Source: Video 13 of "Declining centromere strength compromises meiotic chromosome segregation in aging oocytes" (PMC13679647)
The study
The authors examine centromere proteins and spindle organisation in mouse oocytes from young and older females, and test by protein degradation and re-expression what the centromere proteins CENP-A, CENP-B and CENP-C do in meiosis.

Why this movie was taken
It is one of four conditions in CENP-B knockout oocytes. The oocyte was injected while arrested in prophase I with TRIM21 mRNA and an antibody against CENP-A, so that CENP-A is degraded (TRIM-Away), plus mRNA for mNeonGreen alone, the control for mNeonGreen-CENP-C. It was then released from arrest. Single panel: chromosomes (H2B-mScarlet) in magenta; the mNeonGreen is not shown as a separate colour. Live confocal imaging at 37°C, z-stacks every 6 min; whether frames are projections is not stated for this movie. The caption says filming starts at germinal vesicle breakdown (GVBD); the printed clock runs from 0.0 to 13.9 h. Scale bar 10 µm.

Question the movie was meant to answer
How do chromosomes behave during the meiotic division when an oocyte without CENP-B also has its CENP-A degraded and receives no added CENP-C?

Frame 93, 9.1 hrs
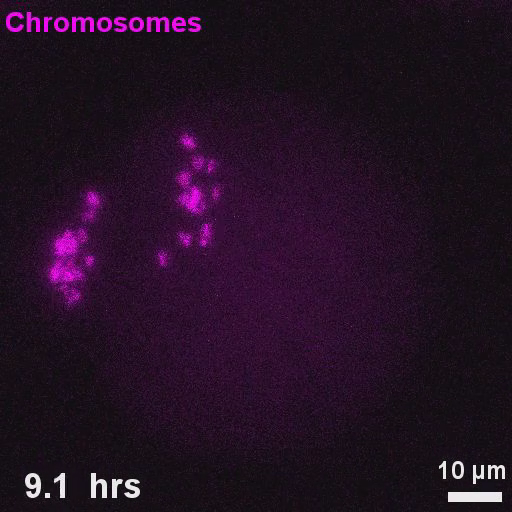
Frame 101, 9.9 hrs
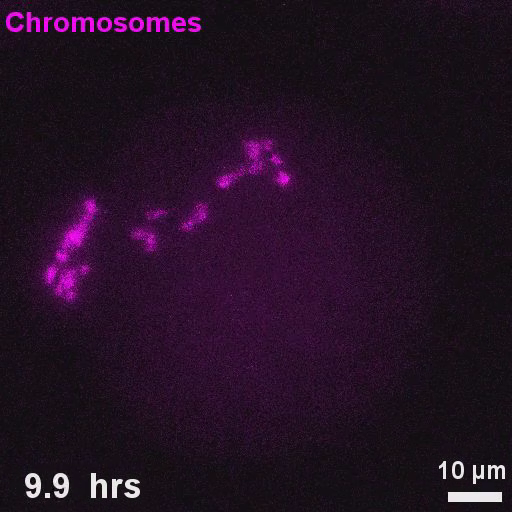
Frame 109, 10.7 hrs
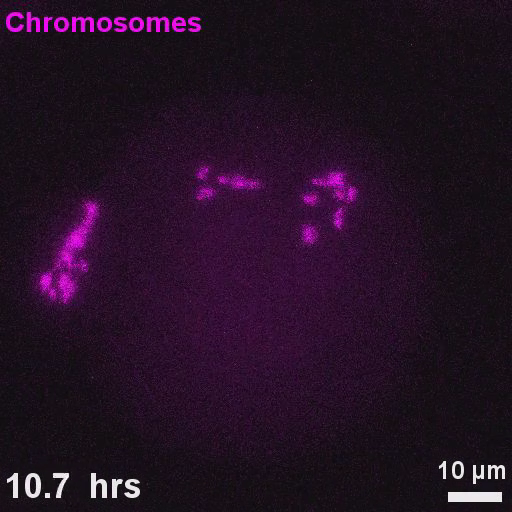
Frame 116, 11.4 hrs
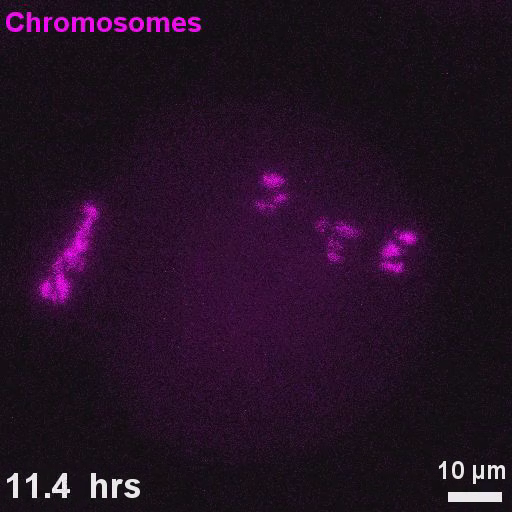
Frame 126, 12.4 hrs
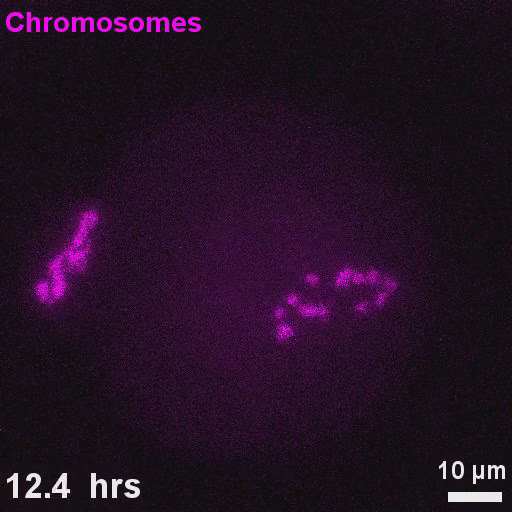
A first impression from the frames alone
The unaligned meiosis II chromosomes travel along a subcortical arc, stay roughly parallel to the nearby cell edge, then return toward the cell centre. Seen: the array is a column next to the polar body side at 9.1 h, slopes along the cell edge at 9.5-9.9 h, is nearly parallel to the edge at 10.7 h, tilts the other way at 11.4-11.9 h as it reaches the opposite side, then leaves the arc by 12.3-12.4 h and sits closer to the cell centre by 13.9 h. The polar body set barely moves, so the whole cell is not turning. Free drift of an unanchored spindle would not obviously keep the array tangential to the cortex. Known: in mouse eggs, actin-driven streaming runs along the cortex away from the spindle region and returns through the middle. Inference: scattered chromosomes may lose the local cortical cap that normally holds the spindle, so the array is carried round by the flow or slides on the cortex. The notes call this drift; the arc and the inward return are a more specific pattern.

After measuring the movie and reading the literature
Disordered egg spindles wander away from polar body
In four of five filmed mouse eggs with centromere protein CENP-A degraded, and not in the one control checked, the egg's second-division chromosomes left the polar-body side and ended up or passed about 50 micrometres from it; what moves them is unknown.

What cannot be tested comes first. These movies have no actin label and no particles in the cytoplasm, and depth is lost, so neither streaming nor sliding on the cortex can be shown. Only one control could be opened.

What is seen: a mouse egg normally parks its second-division spindle under the cortex. In this CENP-B knockout egg with CENP-A degraded, the chromosomes that remain after the first division swing 149 degrees about the cell centre while the polar-body set turns 4 degrees. They pass from 22 to 52 um from the polar body. This is movement within the egg, not stage drift.

The first reader's finer pattern is weaker. In projection the array runs near half the radius, 6-9 um or so from the edge at its outermost until 11.5 h. It lies 29 degrees from the edge direction where chance gives 45, but lies equally well along its own path, and two shorter windows fail the test. A random walk with the same steps sweeps as far in 22% of runs. The late move towards the centre is clear in projection; among the others only Video 9 may show it.

Counting the other movies: three of four other depleted eggs travel (Videos 4, 9, 14; greatest egg-to-polar-body distance 48-52 um), and Video 6 does not. The control, CENP-B knockout with CENP-A kept, shifts 42 degrees and then parks at about 20 um. Video 4 is the most telling: with microtubules labelled, a complete spindle bearing scattered chromosomes glides 150 degrees in 3.6 h at about 0.8 of the radius, within 22 degrees of the tangent from frame 128. Thus the spindle itself moves in that egg; in the main movie this is inferred.

Cause is untested. Published work has a chromosome-induced actin cap and streaming hold the spindle at the cortex, and Cdc42 inhibition detaches it in 7/18 oocytes. Plain loss of the cap predicts leaving the cortex, whereas Video 4 stays near it. A lopsided cap is an inference; confined drift, rotation of the cytoplasm, microtubule pushing and ordinary settling remain open.

The paper's text and legends analyse meiosis I; the Figure 5 stills are described as ending 2 h after anaphase, before this travel. Figures could not be viewed. The nearest opened paper is PMC3690527; what is left is travel to the far side after CENP-A degradation, in four of five filmed eggs. Next: score egg-to-polar-body distance in 3D in all control and depleted eggs already filmed, then image actin.

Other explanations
1. Loss of anchorage, then carriage by the streaming (first reader). For: arc and return in the main movie, possibly v9. Against: v4 stays near the edge and v14 ends on the far side; published Cdc42 or Arp2/3 inhibition gives detachment from the cortex, and the flow itself depends on the cap. About 25%.
2. Confined random drift. For: a matched persistent walk gives the main movie's sweep in 22% of runs, and a long object near a wall tends to lie along it. Against: four of five depleted eggs travel far; v4 stays near the edge throughout its glide. About 30% for the main movie alone.
3. Cytoplasm rotating as a body beneath a fixed PB. No fiducials to test it. About 15%.
4. Ordinary settling after meiosis I. v11 moves 42 deg before parking, so some offset is normal; only one control was opened and five-movie limit is spent. About 20%.
5. Microtubule pushing by an over-long spindle. Not tested; v6 spindles are also long (mostly 26-33 um) yet stay. About 10%.
6. Artefact of stage or whole-egg motion. Under 3%.
The rivals overlap and do not sum to one.

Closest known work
PMC3690527 (opened), the nearest: Cdc42T17N caused partial or complete spindle detachment from the cortex in 7/18 mouse metaphase II oocytes; it cites Yi et al. 2011 for the same after CK-666 or N-WASP knockdown. Same: the meiosis II spindle loses its position. Left as new: the trigger is CENP-A degradation rather than actin inhibition, and the spindle travels to the far side, in v4 beneath the edge.
Yi et al. 2011: not found by search, not opened; known only through PMC3690527.
PMC8448345 (opened): spindle actively held parallel to the cortex in metaphase II, streaming measured by PIV. Rotation in place, not travel.
PMC9858517 (opened): chromatids scatter in eggs after Rec8 loss; scatter volume measured, no whole-array travel in passages read.
PMC3179692 (opened): close-range cortical polarization by chromosomes; no wandering in passages read.

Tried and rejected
Against the reading: v6 stays by the PB; only one control; the random-walk null gives the main sweep 22% of the time; two sub-windows fail the tangent test and the axis follows travel equally well; v11 itself shifts 42 deg.
Technical limits: no cytoplasmic texture for flow, only a smooth dome contaminated by chromosome light, which is not evidence against flow. Automatic cell fits for v4, v6 and v9 were poor, so hand-set circles were used and r/R there is approximate; v9 angles (277 deg) are not relied on. The v14 fit is imperfect (outermost gaps of -1 to -2 um). Egg and PB masks mix at times, so v14 was retracked with a fixed PB mask and v4 by microtubules, where the two spindles merge at frames 112-116. The v9 and v14 distances in a check use the original masks. Ten literature searches found no report of this travel.

